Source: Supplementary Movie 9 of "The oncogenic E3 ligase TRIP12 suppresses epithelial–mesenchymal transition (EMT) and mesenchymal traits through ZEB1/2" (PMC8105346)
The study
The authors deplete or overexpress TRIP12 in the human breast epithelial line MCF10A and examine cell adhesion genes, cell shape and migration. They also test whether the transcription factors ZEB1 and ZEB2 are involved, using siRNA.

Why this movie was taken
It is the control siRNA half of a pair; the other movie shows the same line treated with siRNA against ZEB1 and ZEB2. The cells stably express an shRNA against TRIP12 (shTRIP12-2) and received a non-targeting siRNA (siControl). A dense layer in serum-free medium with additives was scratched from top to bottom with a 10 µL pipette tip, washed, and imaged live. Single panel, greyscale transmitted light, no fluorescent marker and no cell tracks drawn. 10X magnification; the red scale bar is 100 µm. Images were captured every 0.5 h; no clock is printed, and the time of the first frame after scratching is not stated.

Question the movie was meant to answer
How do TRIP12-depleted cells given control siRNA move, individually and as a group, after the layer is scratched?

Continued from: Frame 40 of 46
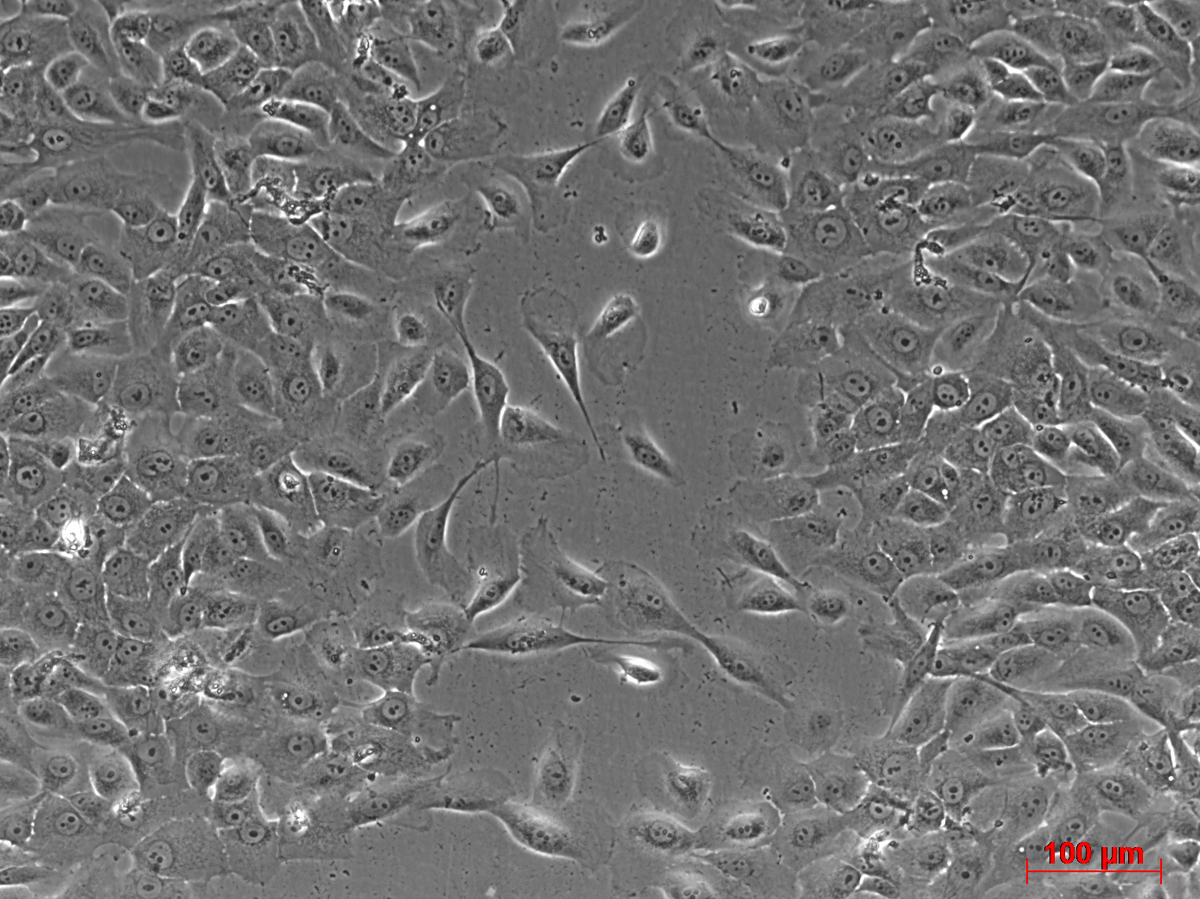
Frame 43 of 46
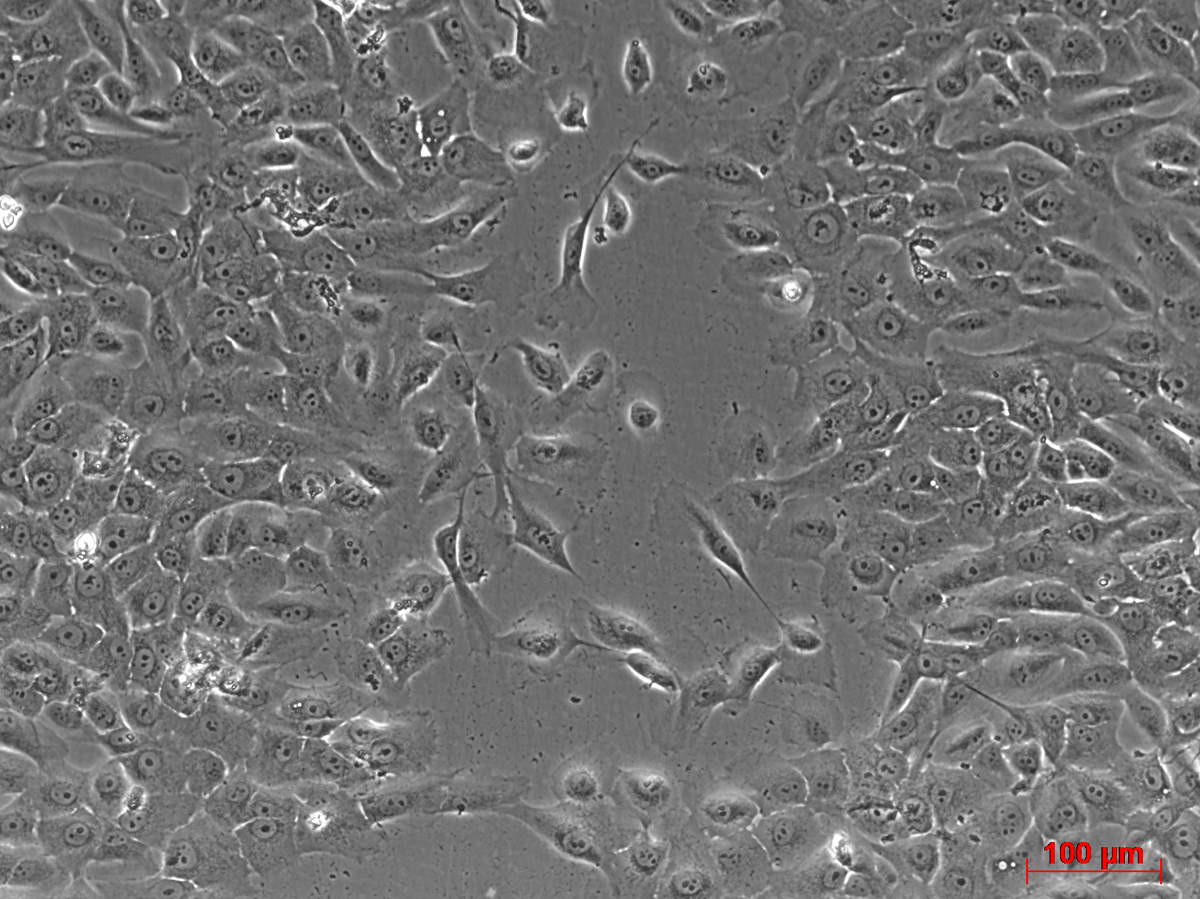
The bridge across the wound holds by changing members, as ties that break are replaced by new contacts. The long spindle finally pulls free of the left layer: its rear lets go within half an hour, probably by myosin-driven retraction, and it shortens while its tip stays joined to the chain. It then spreads a lamella from the old rear, a delayed reversal that fits contact inhibition. A left-cluster cell reaches down to meet that lamella, while on the other side a right-side cell moves about 55–60 µm into the chain. The central leader does the opposite: it leaves the chain and crawls about 45 µm back to the left cluster.

Higher up, the cell that had reached the left margin turns away, crawling about 60 µm along the wound behind a fan and a lengthening tail. The early leader loses its tail in the last half hour beside its neighbour, leaving both compact. The upper wound remains open, so individual re-steering still outweighs a common front.

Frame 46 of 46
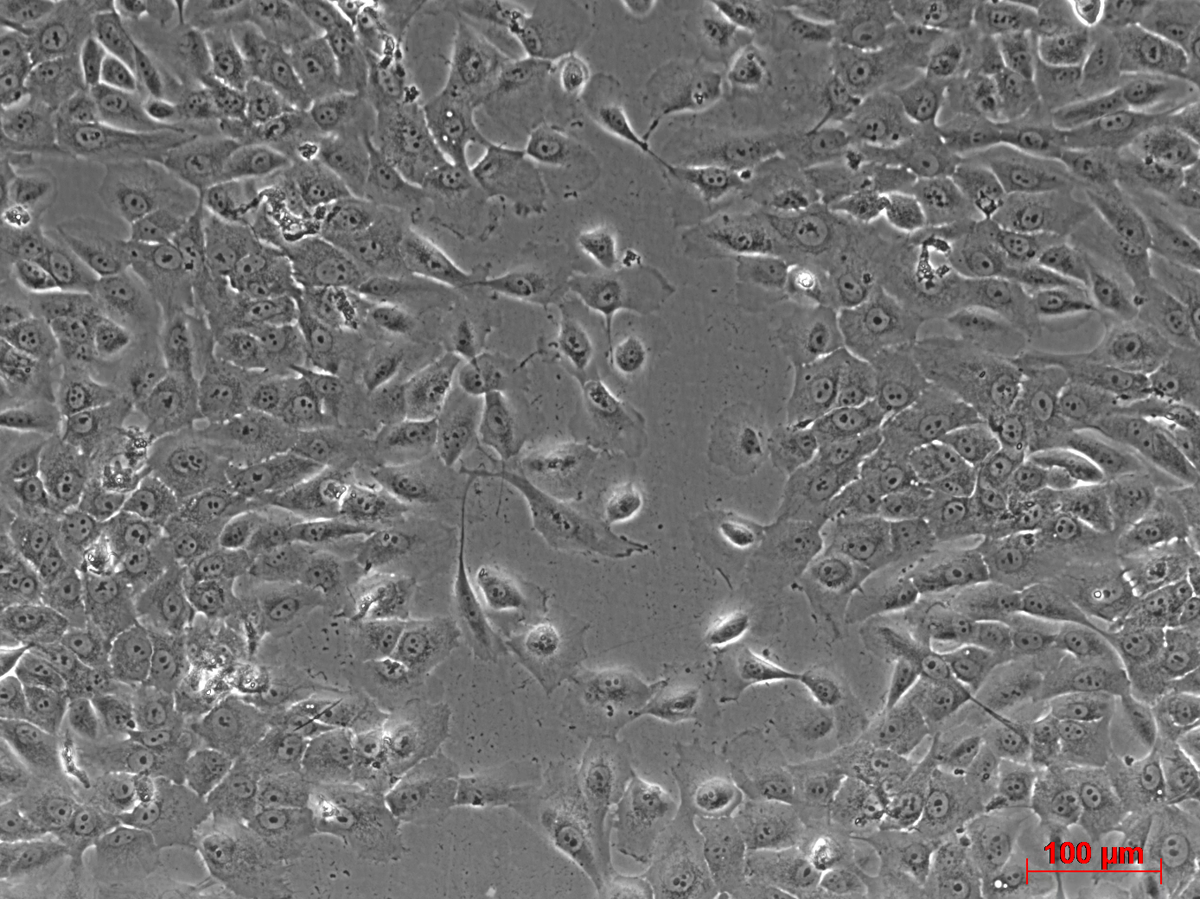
The cells end the movie, about 22.5 h after the first frame, with the wound much narrower but still open, mostly filled by migrants that keep exchanging contacts. The main bridge did not hold: within half an hour its left member rounded and gaps opened at both ends of the chain, though new lamellae nearly reconnect the pieces. Low in the wound closure is firmer. By the last hour a strip of flattened cells reaches from the left sheet to the right one, lamella against lamella, and it is still continuous at the end.

The upper fan-shaped cell loses its long tail, extends into two neighbours, then in the last half hour spreads a lamella on the opposite side while its old front thins to a tail, fitting contact inhibition of locomotion. A right-side spindle frees its tail, rounds and crawls roughly 80 µm to the left group. Near the top, cells from both sides almost meet.

At the right edge a cell rounds, divides into a bright doublet and begins re-flattening, again adding to the layer. Individual, reversible motility thus dominates beside slower sheet advance; what TRIP12 loss or ZEB1/2 contributes requires the paired controls.

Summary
A scratch opens a gap of about 600–650 µm between two MCF10A sheets. Edge cells crawl into it on broad lamellae, probably driven by Rac and Arp2/3, and both margins advance unevenly. From about 3.5 h, cells leave the left margin one by one, and by 6.5 h the right margin sheds them too. Fronts outrun rears, drawing tails of 100 µm or more that often release within half an hour. Free cells commonly cover 50–80 µm/h and the fastest about 110 µm/h for an hour; they turn back, meet and part, and one crosses from the right sheet to the left. By 12 h the gap holds many roaming cells and short-lived chains. From about 16.5 h, the slower sheets start to absorb them. Bridges reach across from about 19.5 h; the main one fails by the end, but low in the wound a strip of cells joins the two sides through the last hour. At 22.5 h the sheets have each advanced roughly 200 µm at mid-height and the wound is still open there. At least seven cells divide, six in the right layer and one in the left; their daughters stay in the layer.

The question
The movie answers how these cells move clearly as a description. They migrate in a mixed mode: the sheets advance slowly, while many edge cells detach and migrate singly, fast and with unstable direction. Frames 8–14 show detachment from both margins, frames 17–29 independent turning and temporary contacts, frame 34 re-absorption, and frames 40–46 incomplete bridging. Group movement is therefore loosely coupled, and single cells cross well before either sheet.

This movie alone does not show why, but its companions narrow the causes. In the paired siZEB1/2 movie, the same line advances as two continuous sheets with no evident free-roaming cells, and the sheets travel at least as far, so scattering appears to need ZEB1/2 and is not required for closure. TRIP12-depleted cells carrying the empty vector (Movie 2) scatter much as here, while shControl cells (Movie 1) close mainly as sheets. Each is one field, and starting density differs, so this supports but does not prove a TRIP12–ZEB1/2 link. Which adhesion genes act is not visible: E-cadherin-null MCF10A cells still keep cell–cell contact (PMC4131020), so losing E-cadherin alone may not be enough.

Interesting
1. Cohesion depends on position and time. Cells scatter at the edge, yet cells behind it, including spindles crowded together in frame 1, become broad and polygonal with beaded borders (frames 25, 34, 46). This could mean a reversible, density-dependent state. I am fairly sure of the shapes, unsure of the state. Test with live E-cadherin imaging and ZEB1/2 staining by distance from the edge.

2. Contact has no single outcome. Cells back away, pass each other or cluster (frames 29, 31, 34, 37, 46), and one cell, the early left leader, does several of these in turn: overtaken, it doubles back, leads the upper cluster, leaves it and reverses. So the outcome changes within a cell, not only between cells. In neural crest, switching from E- to N-cadherin is needed for contact inhibition of locomotion (PMC4552721); a mixed cadherin state here is a guess. Test by scoring collisions with a Rac biosensor and cadherin reporter, with and without E- or N-cadherin blocking.

3. Rear release limits migration. Long tails persist, then retract abruptly (frames 11–19, 43), suggesting adhesion turnover lags behind protrusion. I am moderately sure, although cell–cell ties could also hold rears. Test with paxillin and junction reporters, and by inhibiting ROCK or calpain.

